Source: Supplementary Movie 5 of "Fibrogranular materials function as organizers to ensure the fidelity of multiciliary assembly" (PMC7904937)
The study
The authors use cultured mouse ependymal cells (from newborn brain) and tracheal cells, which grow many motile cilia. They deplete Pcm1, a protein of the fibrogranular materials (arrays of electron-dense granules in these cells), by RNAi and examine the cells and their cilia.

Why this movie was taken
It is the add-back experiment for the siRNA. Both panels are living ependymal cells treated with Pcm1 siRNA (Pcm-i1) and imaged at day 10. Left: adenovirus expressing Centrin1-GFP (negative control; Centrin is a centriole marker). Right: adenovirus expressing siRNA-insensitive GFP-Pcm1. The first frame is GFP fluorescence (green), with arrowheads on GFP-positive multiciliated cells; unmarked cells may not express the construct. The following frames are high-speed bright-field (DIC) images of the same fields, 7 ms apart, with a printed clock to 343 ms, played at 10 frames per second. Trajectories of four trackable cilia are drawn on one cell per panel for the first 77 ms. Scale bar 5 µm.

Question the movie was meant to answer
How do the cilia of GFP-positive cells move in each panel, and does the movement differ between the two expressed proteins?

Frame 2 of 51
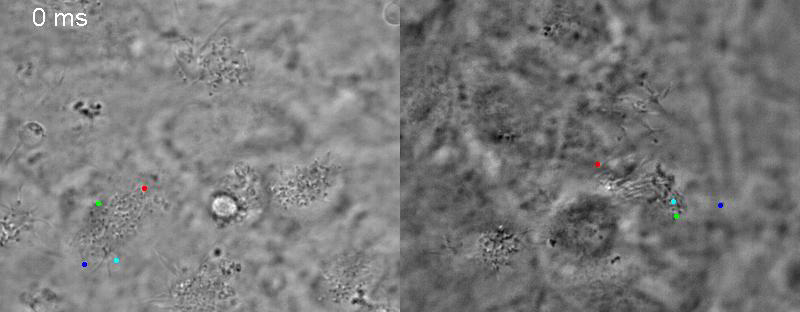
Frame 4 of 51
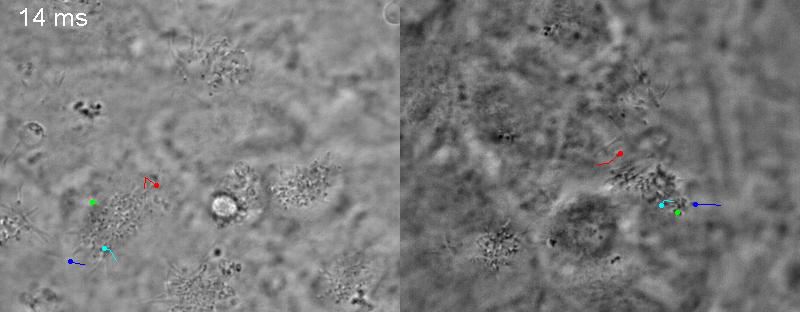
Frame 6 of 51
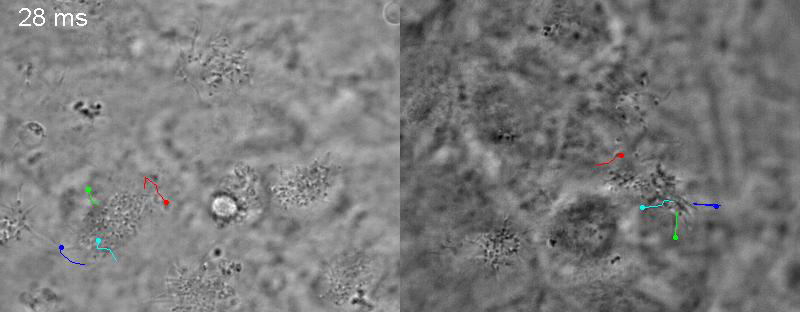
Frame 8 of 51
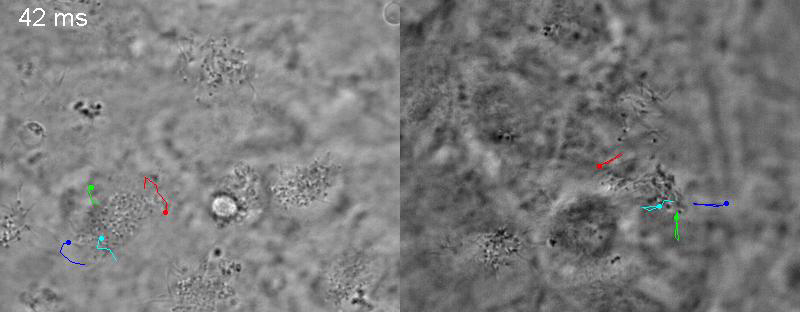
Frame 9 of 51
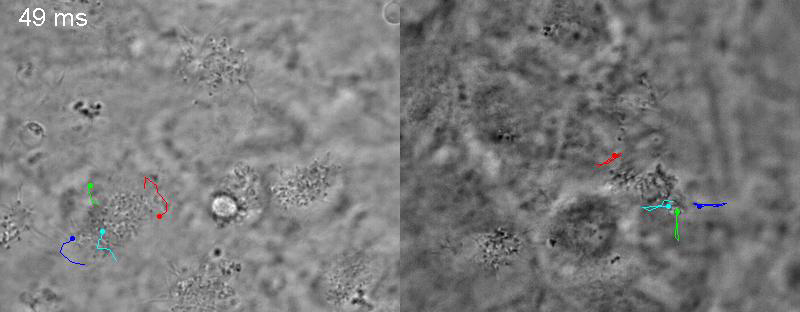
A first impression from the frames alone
Two groups of cilia on the rescued cell seem to beat at different rates and drift through phase instead of locking. Seen: after tracking ends, a faint dark dot returns at the outer turning point of the outermost tracked cilium (119, 168, 210, 252, 287, 329 ms). The track itself is at or near that point at 0, 42 and about 77 ms. This gives a cycle of about 41 ms. The flank cilia and clump reach their outer posture near 21, 94, 133, 168, 207, 245, 280 and 318 ms, about every 37 ms. The dot comes before the nearest flank posture by about 14 ms at 119-133 ms, coincides near 168-210 ms, and follows by 7-11 ms at the end. Inference: the dot is that cilium's tip seen end-on. If so, returned Pcm1 restores planar beating without entraining all cilia of the cell, so local coordination would not require one cell-wide rhythm.

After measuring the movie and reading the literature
One cilium drifts out of step with neighbours
In one field of brain-lining cells given back Pcm1, one outlying cilium beat about 24 times a second beside a group beating 27 times a second and slipped steadily out of step; mixed rhythms also occur in control cells, so this is probably ordinary.

Two things the larger claim needs could not be tested: whether the slow cilium and the faster group belong to one cell, and whether they are coupled. What follows rests on one cilium and one patch.

The observation holds. The faint dot is the tip of the outermost tracked cilium: in 6 of 6 events it stands far above background, lies on the tracked stroke line, turns into a streak along it, and appears again near the inner end. It returns every 41.25±0.68 ms, 24.2 Hz. The clump swung by the flank cilia returns, over nine events, every 36.89±0.12 ms, 27.1 Hz; the tip goes from 10 ms ahead to 14 ms behind, a slip of 0.67 cycle in 210 ms. Lower flank, left flank and tail patch need no rate other than the clump's, whereas the tip, upper and upper-left cilia do.

Several results temper this. The slip is uneven, with nearly half in its first step. A wider box around the same cilium gives 25.1 Hz. The rate test also flags an empty box beside the cilium, so small gains mean nothing.

Is it about Pcm1? Nothing shows that. In Movie 3, 2 of 2 control-siRNA patches hold more than one rate: 19.4 and 13.7 Hz in one, 16.6 and 18.4 Hz in the other. Mixed rates therefore occur without depletion or rescue. But the exact pattern, a lone cilium off its group's rhythm, did not repeat: of two lone control cilia, one kept close to its group (19.9 against 19.4 Hz) and the other gave no reliable peak. This counts against isolation as the cause, and I no longer offer it.

One-cell ownership is doubtful. GFP spots span about 23 µm in several dense patches, and the cilium strokes beyond the visible spots, though the authors marked one cell and tracked this cilium as part of it.

The paper scores this experiment as planar and pools single-cilium frequencies with a wide spread; I found no comparison of rhythm or phase within a cell in the text, Fig. 3, Supplementary Fig. 3 or review file passages. The nearest paper opened finds local frequency patches in zebrafish nose with similar rates within a cell; separated Volvox flagella with unequal rates drift.

So the drift is real and the first reader's identification of the tip is right. That planar beating can return without one cell-wide rhythm is possible but unproven. Faster, longer recordings with cell borders labelled, in control and rescued cells, would decide it.

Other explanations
1) Two adjacent cells, or an unlabelled neighbour owning the slow cilium: about 25%. For: GFP puncta span about 145 px, about 23 µm by my estimate of the Fig. 3h bar (about 31 px per 5 µm), in more than one dense patch; the visible GFP ends near x=680 and the cilium strokes x=690-722. Against: one author arrowhead; the authors tracked this cilium as that cell's; the adjoining tail patch is at 26.9 Hz, so an upper/lower split alone does not explain it. The same caveat holds for the two control patches. 2) Residual Pcm1-loss defect: about 7%. For: the authors call depleted-cell frequencies 'uneven'. Against: planar track, and a rate above the paper's rescued mean of about 15 Hz; control patches also mix. 3) Same rate with constant lag plus sampling jitter: under 2%; a check. Weak counter-signal: 25.1 Hz with the wider box. 4) Passing or fixed particle: under 1%; checks. 5) Overlay, repeated or spliced frames: under 1%; events measured after tracking ends, frame differences 3.2-3.9 with no duplicate.

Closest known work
Nearest opened: PMC9940908 (passages), zebrafish nose: frequency patches, synchrony only local, cilia of a cell at similar frequency with a smaller spread than the whole epithelium. Same: local agreement with wider mismatch. Differs: tissue; there one cell looks nearly uniform. Left as new: following one mouse ependymal cilium's phase against its patch, in 1 patch, with one-cell ownership unproven. PMC4113993 (passages): separated Volvox flagella 8.2% apart in rate drift almost linearly and lock when close; algal, two cells. PMC7790191 (passages): cultured mouse ependymal cells; cells defined as connected pixels with limited frequency spread, then averaged; no within-cell phase in the passages read. PMC9680496 (review, passages): fluid and intracellular links in metachronal waves. PMC10556628 and PMC5651853: search openings only. Nine searches found no closer report.

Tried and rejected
Particle and constant-lag readings (above). Isolation as the cause of drift: proposed in my first filing, now withdrawn because 0 of 2 lone control cilia were clearly off their group's rate. First clump event list missed the 280 ms event and gave a false 25 Hz; redone. A PCA phase for the clump failed (slope 19.9 Hz, residual 0.49 cycle) and its lags were discarded. Green cilium: event signal at noise level; spectral 22.7 Hz with gain 0.109 but R2 only 0.158, not relied on. The neighbour cell in the right panel had no reliable beat peak (8-15 Hz depending on range). Ctrl B left (17.3 Hz, gain 0.021) and ctrl A tail (19.9 Hz, gain 0.006) fall below the background gain and are not counted; ctrl B outlier (14.0 Hz, gain 0.126) may be another cell. Movie 4 is crowded and slowly sampled; its tracheal cells were not separable.

